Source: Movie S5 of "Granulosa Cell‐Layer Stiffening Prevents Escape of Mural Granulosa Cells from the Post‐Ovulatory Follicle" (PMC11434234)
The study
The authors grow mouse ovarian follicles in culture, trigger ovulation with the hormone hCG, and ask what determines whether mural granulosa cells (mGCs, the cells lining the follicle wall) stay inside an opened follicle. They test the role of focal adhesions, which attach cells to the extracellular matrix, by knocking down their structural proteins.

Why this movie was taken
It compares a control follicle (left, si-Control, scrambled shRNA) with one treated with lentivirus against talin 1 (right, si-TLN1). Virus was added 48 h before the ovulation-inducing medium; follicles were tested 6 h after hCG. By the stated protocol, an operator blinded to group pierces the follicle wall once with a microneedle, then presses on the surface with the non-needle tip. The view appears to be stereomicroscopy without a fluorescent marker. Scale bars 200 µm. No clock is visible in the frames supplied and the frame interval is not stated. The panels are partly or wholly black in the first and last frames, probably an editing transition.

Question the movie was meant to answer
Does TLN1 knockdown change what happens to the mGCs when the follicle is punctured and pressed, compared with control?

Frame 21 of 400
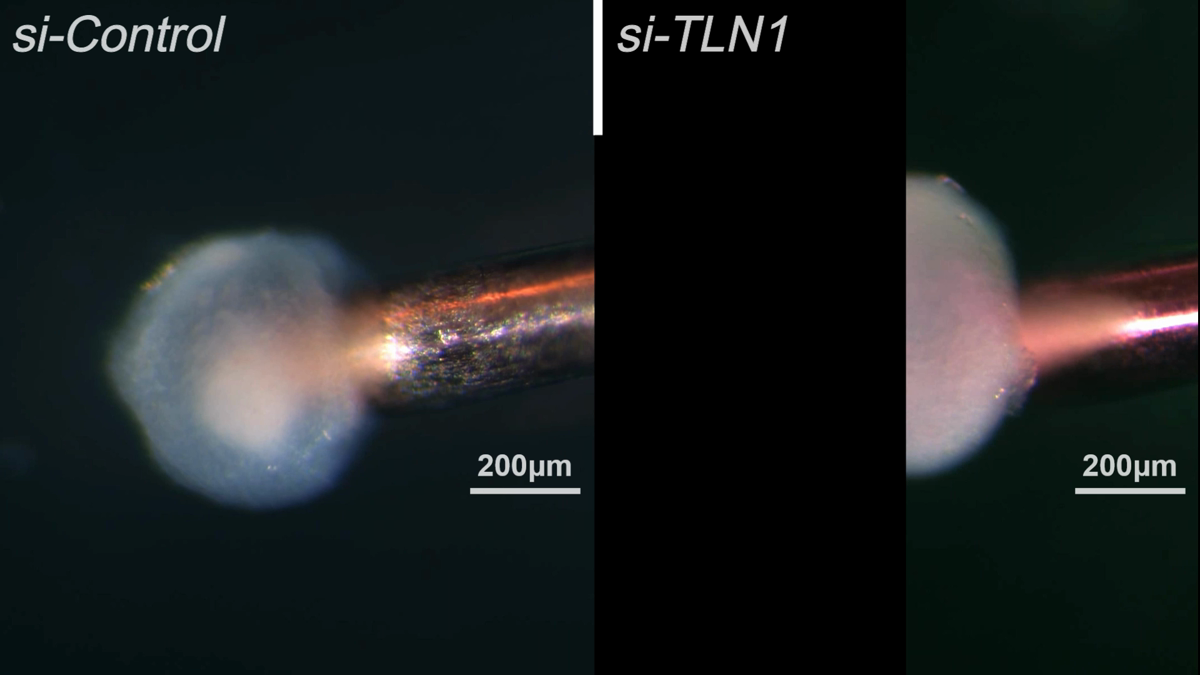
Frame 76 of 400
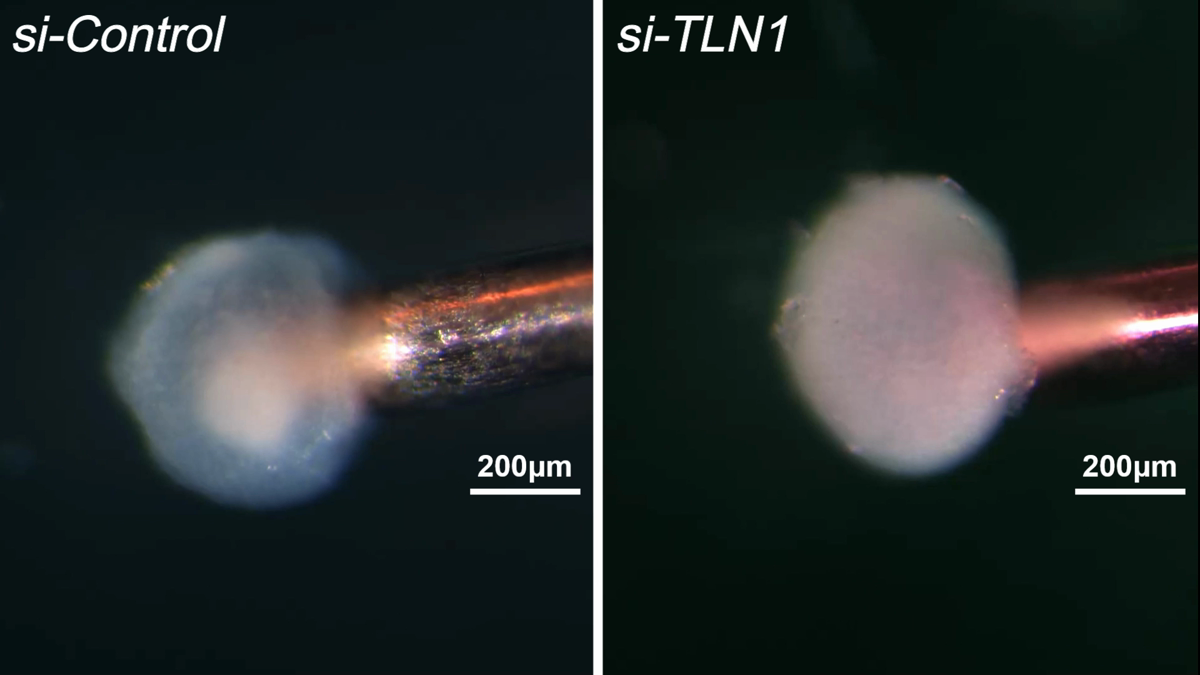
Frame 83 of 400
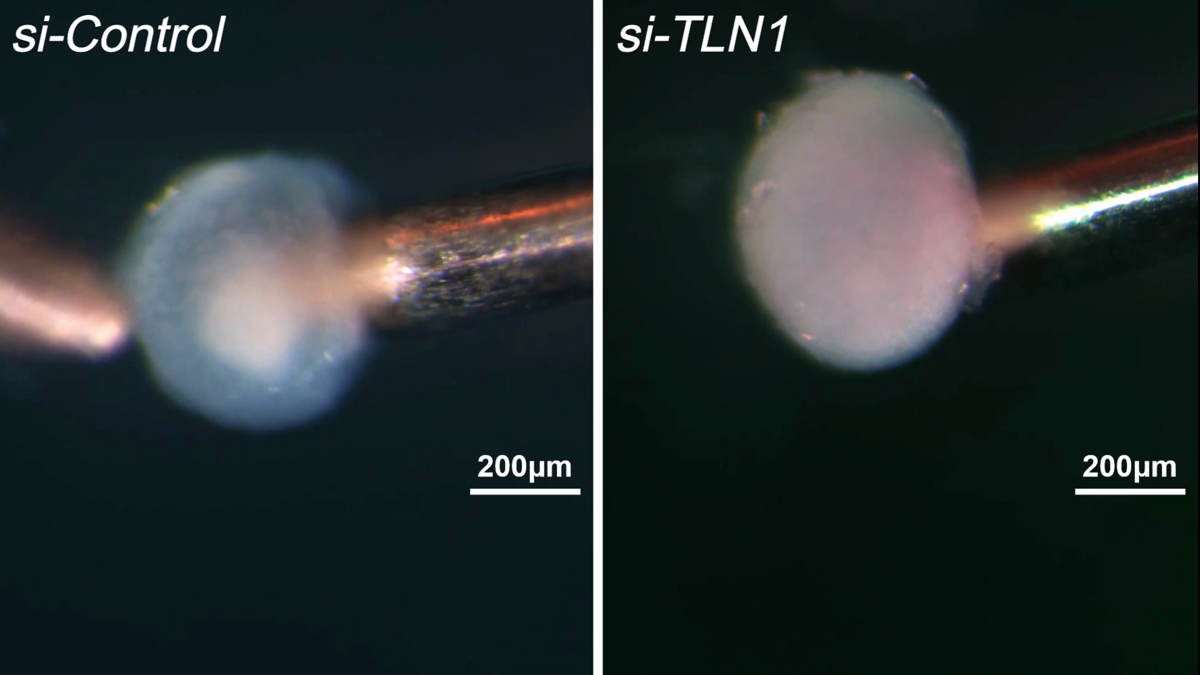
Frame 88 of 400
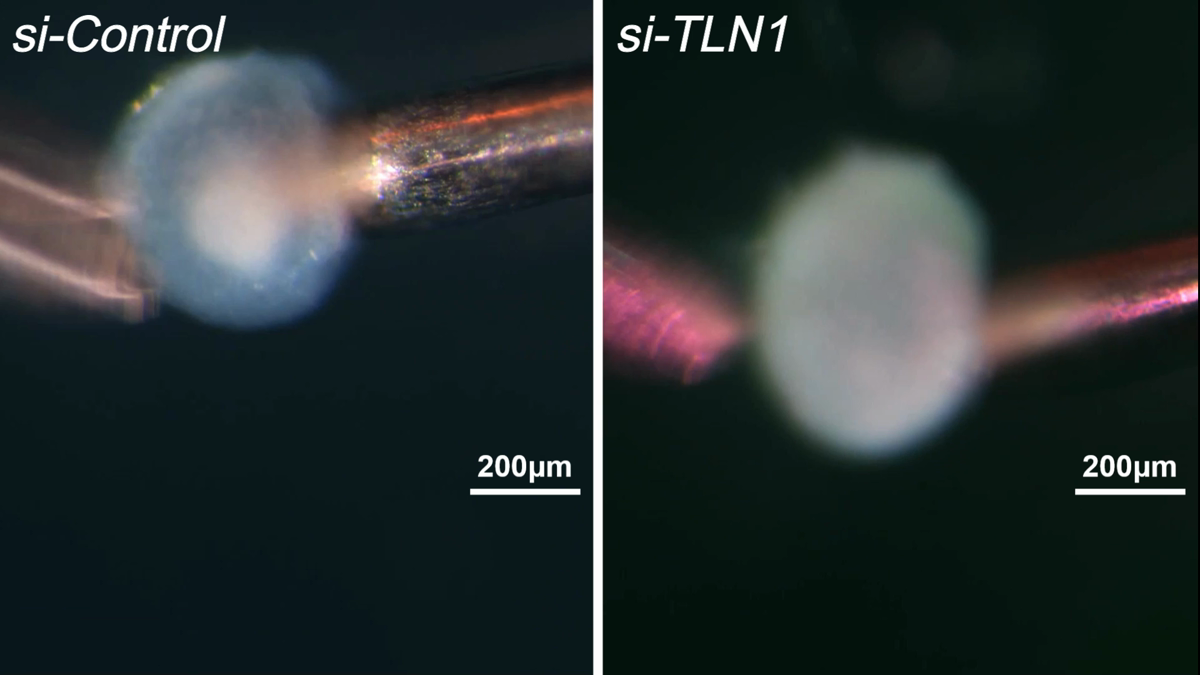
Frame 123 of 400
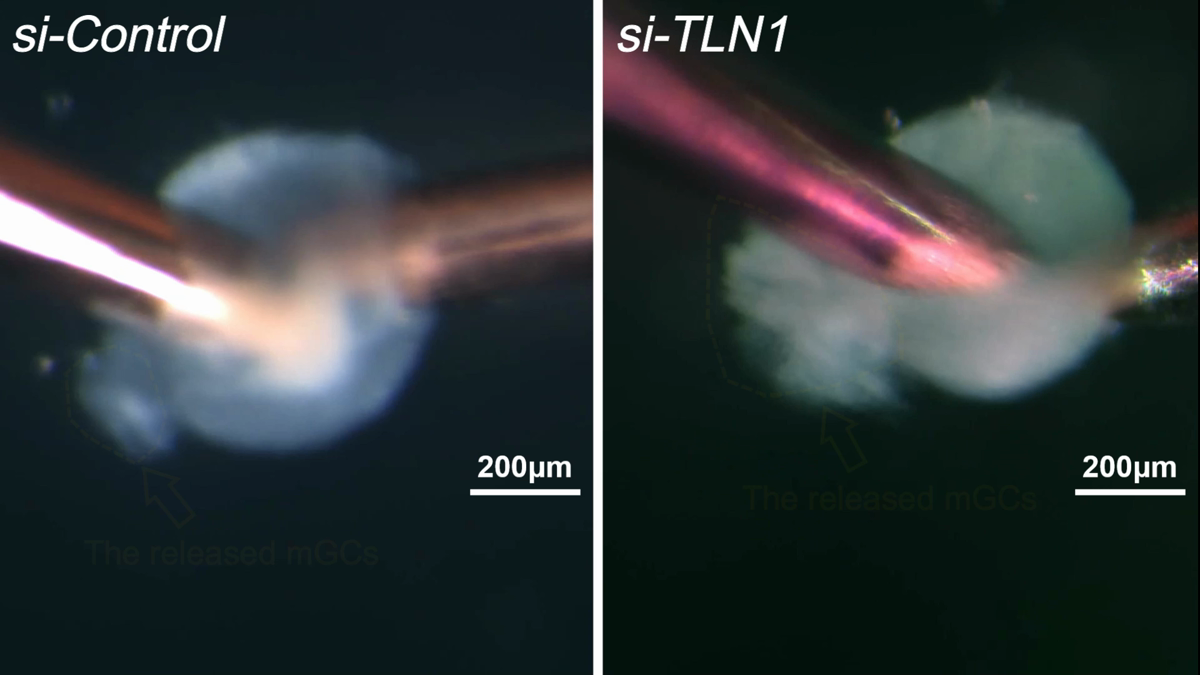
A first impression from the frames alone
Talin-depleted cells escape at once under pressing; control wall herniates as a smooth bulge before a lobe separates. At frame 106 the si-TLN1 follicle already has a loose mass outside, while the control only has an angular flank. At frame 117 the control has a smooth bulge continuous with its wall, and by frame 123 the flank is rounded again with a small separate lobe. The difference may therefore be in failure mode as well as amount: the control stretches as one layer and then yields locally, whereas the knockdown has almost no delay. Loss of integrin-actin coupling could remove this stretch phase. The smooth control bulge could also be mGCs still covered by basal lamina or theca. Panel synchrony, playback speed, force and hole size are unknown, so the delay in frames is only suggestive.

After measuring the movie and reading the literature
Talin-depleted follicle cells spill earlier when pressed
In one pair of punctured mouse follicles, talin-depleted wall cells spilled out sooner and in larger bulk than control cells, which came out as one small plug, but the timing cannot be separated from how each follicle was pressed by hand.

Tests that this claim needs could not be done: force, hole size and real time are not recoverable, and no matrix label exists. Cause is therefore untested, and the TLN1 comparison is one follicle per group.

After the ovulatory signal, cells lining a follicle stiffen into a layer that stays behind when the egg leaves. This movie pierces and presses a control and a talin-depleted follicle. The first reader proposed that the control wall stretches into a smooth bulge and then yields, while the knockdown yields at once.

The order is real in this pair. In the knockdown a thin plume leaves one or two frames after the tool lands at 100. In the control the tool arrives at 103 and a clear bulge is present at 113-115. Final projected areas are about 26,000 and 70,000 square micrometres.

The proposed sequence is not supported. The control bulge does not retract: protrusion rises from 46 µm at 113 to 121 at 120 and stays near 127. It becomes the lobe. Once focus improves at 123 that lobe is lumpy, and the blurred knockdown mass also looks round. The focus measure is not a clean step, so this rests partly on the eye. A thin matrix cover cannot be excluded.

The delay is not evidence of a missing stretch phase. Control bulging accompanies greater flattening: extent is up 5% at 113 and 11% at 124. The knockdown is up 4-6% when it first leaks. Within mask error these do not differ. A slight control outpouching even appears before measurable flattening, so onset depends on definition. Cuts and blended frames make frame counts unsafe as time.

In the other movies, smaller release from hCG-treated controls recurs in 3 of 3, by eye. A shorter delay recurs in 1 of 2 knockdown movies: loosely in S6, not in S4, where vinculin-depleted cells resist long indentation and burst by frame 249, as their control shows a knob. Those cells leave as a coherent string, so raggedness is not a constant either. Neither movie repeats TLN1 alone.

The source paper reports that knockdown cells burst out easily while controls struggle, labels the stiff outcome partial protrusion, and shows talin-depleted clumps fragmenting. Pressing was by hand, nominally equal and unmeasured. The nearest true bulge-then-open sequence I opened is natural stigma formation.

Conclusion: the contrast in onset and amount is present in one pair; the failure-mode claim is not supported. What remains is the authors' stated effect, with loading and focus as likely contributors to the rest.

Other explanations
1) Talin loss removes a stretch-before-yield phase. For: early TLN1 leak, about 10-frame control delay; S6 knockdown escapes about 4 frames after contact, control about 8 after repeated presses. Against: similar extent at escape (+4 to +6% against +5%); in S4 si-VCL is indented from about frame 231 to 247 and bursts by 249, while its control shows a knob at about the same time. Vinculin is a different protein, so this only shows that delay varies. Likelihood 0.1.
2) Control bulge transiently covered by basal lamina or theca. For: rounded contour at 113-117. Against: needle had worked this left flank at 90-96, no tear seen, lumpy once in focus. Untested without a label. Likelihood 0.15 as a contributor.
3) Hole, press or playback difference. For: cuts at 97-98 in both panels, double-exposed frames 84, 88, 108, 112, no clock, different needle work. Against: the direction of the amount difference repeats in 3 of 3 movies. Likelihood 0.6 as a contributor to timing. Rivals 2 and 3 can coexist with the best explanation, so these figures do not sum to one.

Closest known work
PMC11434234 (source, opened in passages): same assay, same contrast in ease and amount; does not time escape or describe its shape. What is left as new is only the frame-by-frame order in one pair, which is uncontrolled for load. PMC11567896 (opened in passages): intact mouse follicles distend at the thinnest wall (stigma) and then rupture; a real bulge-then-open sequence, but no puncture or talin knockdown. PMC4386027 (opened in passages): Drosophila muscles detach without talin, partly in weaker mutants; same principle, different tissue. PMC11500180 (not opened, abstract only): molecular programmes of ruptured against unruptured wall.

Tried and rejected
Circle fits contaminated by tool or needle (control f101, 108, 112; knockdown f98-100, 118) were discarded. Flank-box high-pass energy was dominated by tool glare; only the lower rim was used, and it is not a clean step (f110 = 1.28). Frame differences gave cuts and blends but no clock. Extent was not measured in S4 and S6, so delay there is by eye. Five literature searches found no timed escape under pressing; this is a limited search.

